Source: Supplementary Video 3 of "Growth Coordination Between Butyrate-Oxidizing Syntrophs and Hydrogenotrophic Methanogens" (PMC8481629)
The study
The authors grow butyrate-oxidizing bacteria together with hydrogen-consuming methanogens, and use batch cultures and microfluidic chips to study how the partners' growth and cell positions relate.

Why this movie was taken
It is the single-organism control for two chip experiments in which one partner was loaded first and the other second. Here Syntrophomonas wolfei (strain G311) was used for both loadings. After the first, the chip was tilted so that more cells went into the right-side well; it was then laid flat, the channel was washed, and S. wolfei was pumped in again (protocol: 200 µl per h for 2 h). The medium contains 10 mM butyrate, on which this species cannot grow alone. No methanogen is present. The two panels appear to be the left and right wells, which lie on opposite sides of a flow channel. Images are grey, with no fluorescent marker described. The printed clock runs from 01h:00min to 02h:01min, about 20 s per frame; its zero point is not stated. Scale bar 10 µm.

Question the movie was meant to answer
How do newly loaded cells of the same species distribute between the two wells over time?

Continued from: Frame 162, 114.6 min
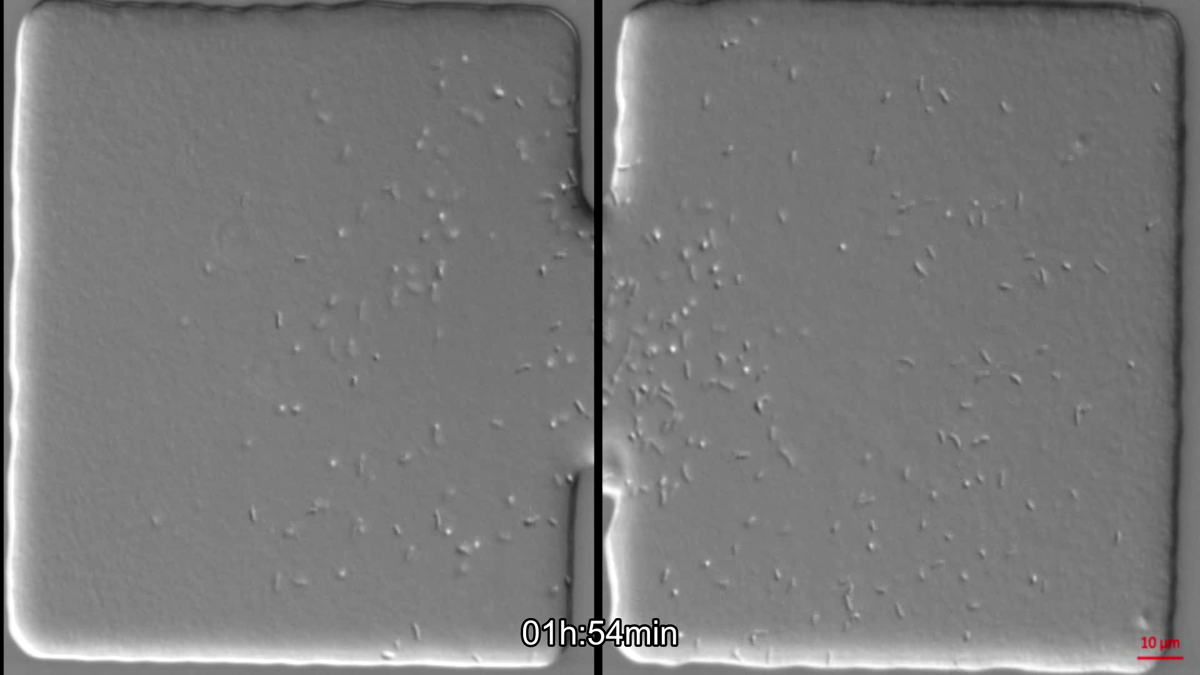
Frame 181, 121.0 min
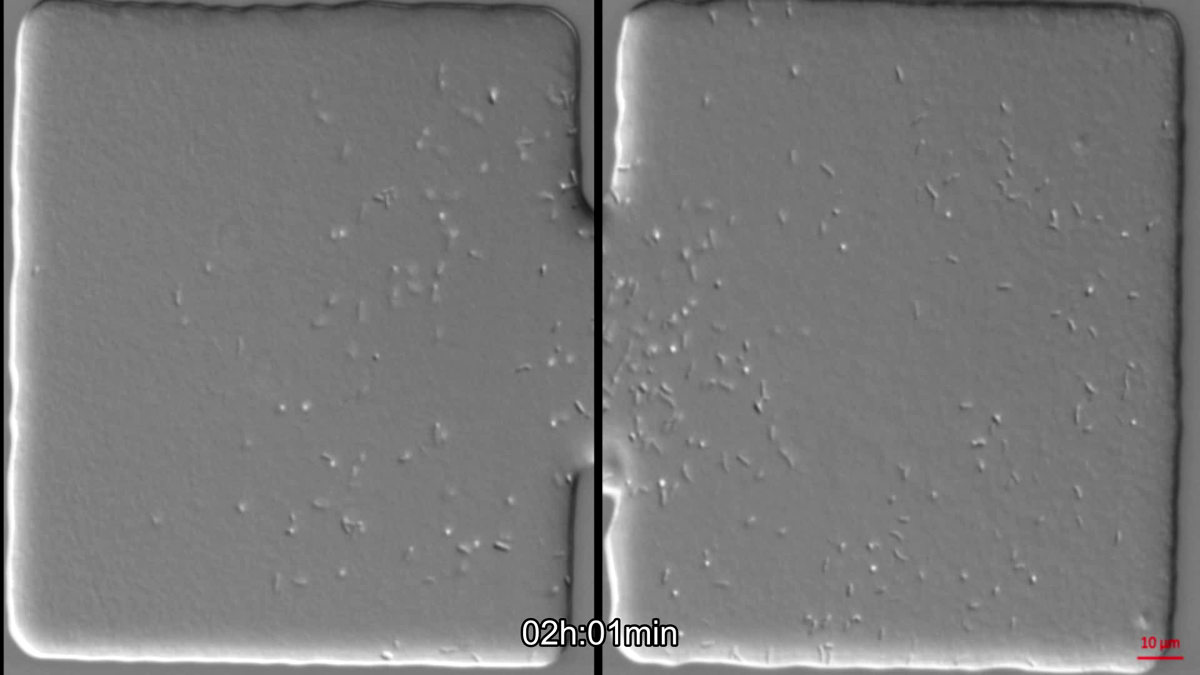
The loose *S. wolfei* cells in the right well keep moving away from the mouth as a group, with no new influx. By 121 min they have shifted roughly 10 µm toward the far wall and the gap behind them is wider. Diffusion could carry one rod that far, but a shared shift favours weak residual flow, although tracks are too sparse to exclude swimming.

In the left well, a few rods also go deeper, in the opposite direction. One that can be followed over the last minutes moves from about 96 to 119 µm in and reaches the far wall. A single tilt therefore cannot push cells outward in both wells, so flow into each well or swimming are better candidates, though diffusion could explain this one rod.

Attachment continues cell by cell: two rods near the right well's far wall hold their spots from about 117 min, most cells left in the left well keep their places, and the mouth crowd barely changes.

The movie thus ends with newcomers in both wells and the right still fuller. Supply, transport and random attachment probably set this distribution, with no clear sign that residents attract or repel their own kind.

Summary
*Syntrophomonas wolfei* gains energy from butyrate only when a partner removes its hydrogen. These unpartnered cells should hardly grow, so their changing numbers mainly reflect delivery, transport and attachment. At 60 min, nearly 60 rods occupied the right well, mostly at its mouth, and only a handful the left. Most residents held their places, showing durable adhesion; about two-thirds of the original positions were still recognisable at the end.

From about 77 min, and steeply after 80 min, newcomers filled the left entrance (83.4 min). This was far too fast for division. Cells then spread inward, and another pulse entered both wells around 94-97 min and went on feeding the right one until about 102 min. After that, large influxes stopped. Loose cells dispersed, leaving a sparse left-well population, much of it held in place, and, on the right, an anchored crowd separated by a gap from cells reaching the far wall by 107.8 min. Several dozen newcomers apparently attached across the two wells. At 121 min the right well remained fuller, but the original imbalance had fallen from roughly tenfold to less than twofold. Diffusion plus weak inward drift probably explains most of the spread, with swimming not excluded.

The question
The movie answers this largely. Newly loaded *S. wolfei* entered both wells: mainly the emptier left one at first (83.4 min), then both (97.3 min), then mainly the right (100.7 min). By 121 min each well had gained a similar number of visible cells, roughly 80 on the left and 90 on the right. Residents did not block entry. About a quarter of the cells held in their crowd at the end were newcomers, roughly replacing residents that left, so there is no clear sign of attraction or avoidance of their own kind. In the paper's two-species movies, newcomers gathered mainly in the well already holding more of the partner: about 150 more cells there against 75 opposite when methanogens came second, and about 80 against 12 when *S. wolfei* came second. The contrast fits a partner effect, but rests on one pair of wells per experiment. Unlabelled cells, pulsed delivery and focus losses prevent exact newcomer counts or separation of cell behaviour from flow.

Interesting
First, loose right-well cells moved away from the mouth together: their typical depth rose from about 40 to 80 µm between 101 and 119 min, leaving a gap behind. In the left well the loose cells went deeper in the opposite direction, and one rod reached the far wall by 121 min. Slow water loss through the chip walls could draw fluid into both wells; directed swimming is an alternative, since this species expresses flagellar and chemotaxis genes (PMC11087674). I am fairly confident of the right-well shift, but not of its cause. Killed cells and beads of similar size would separate these.

Second, many fixed cells look dot-like, as rods held end-on would. Attachment may begin at one pole. My confidence is low to moderate, because focus changes can mimic this and no cell was clearly seen to tip. Focal stacks, membrane dye and flagella or pilus staining would test it.

Third, some newcomers stop beside cells already held. One came to rest against a fixed cell about 71 µm into the right well at 69 min, two formed a chain at the right crowd's inner edge at about 106-107 min, and a small group persists about 40 µm into the left well from 97.3 min. They could reflect cell-to-cell adhesion or sticky surface patches. My confidence is low. Two-colour loadings and comparison with random attachment would help.

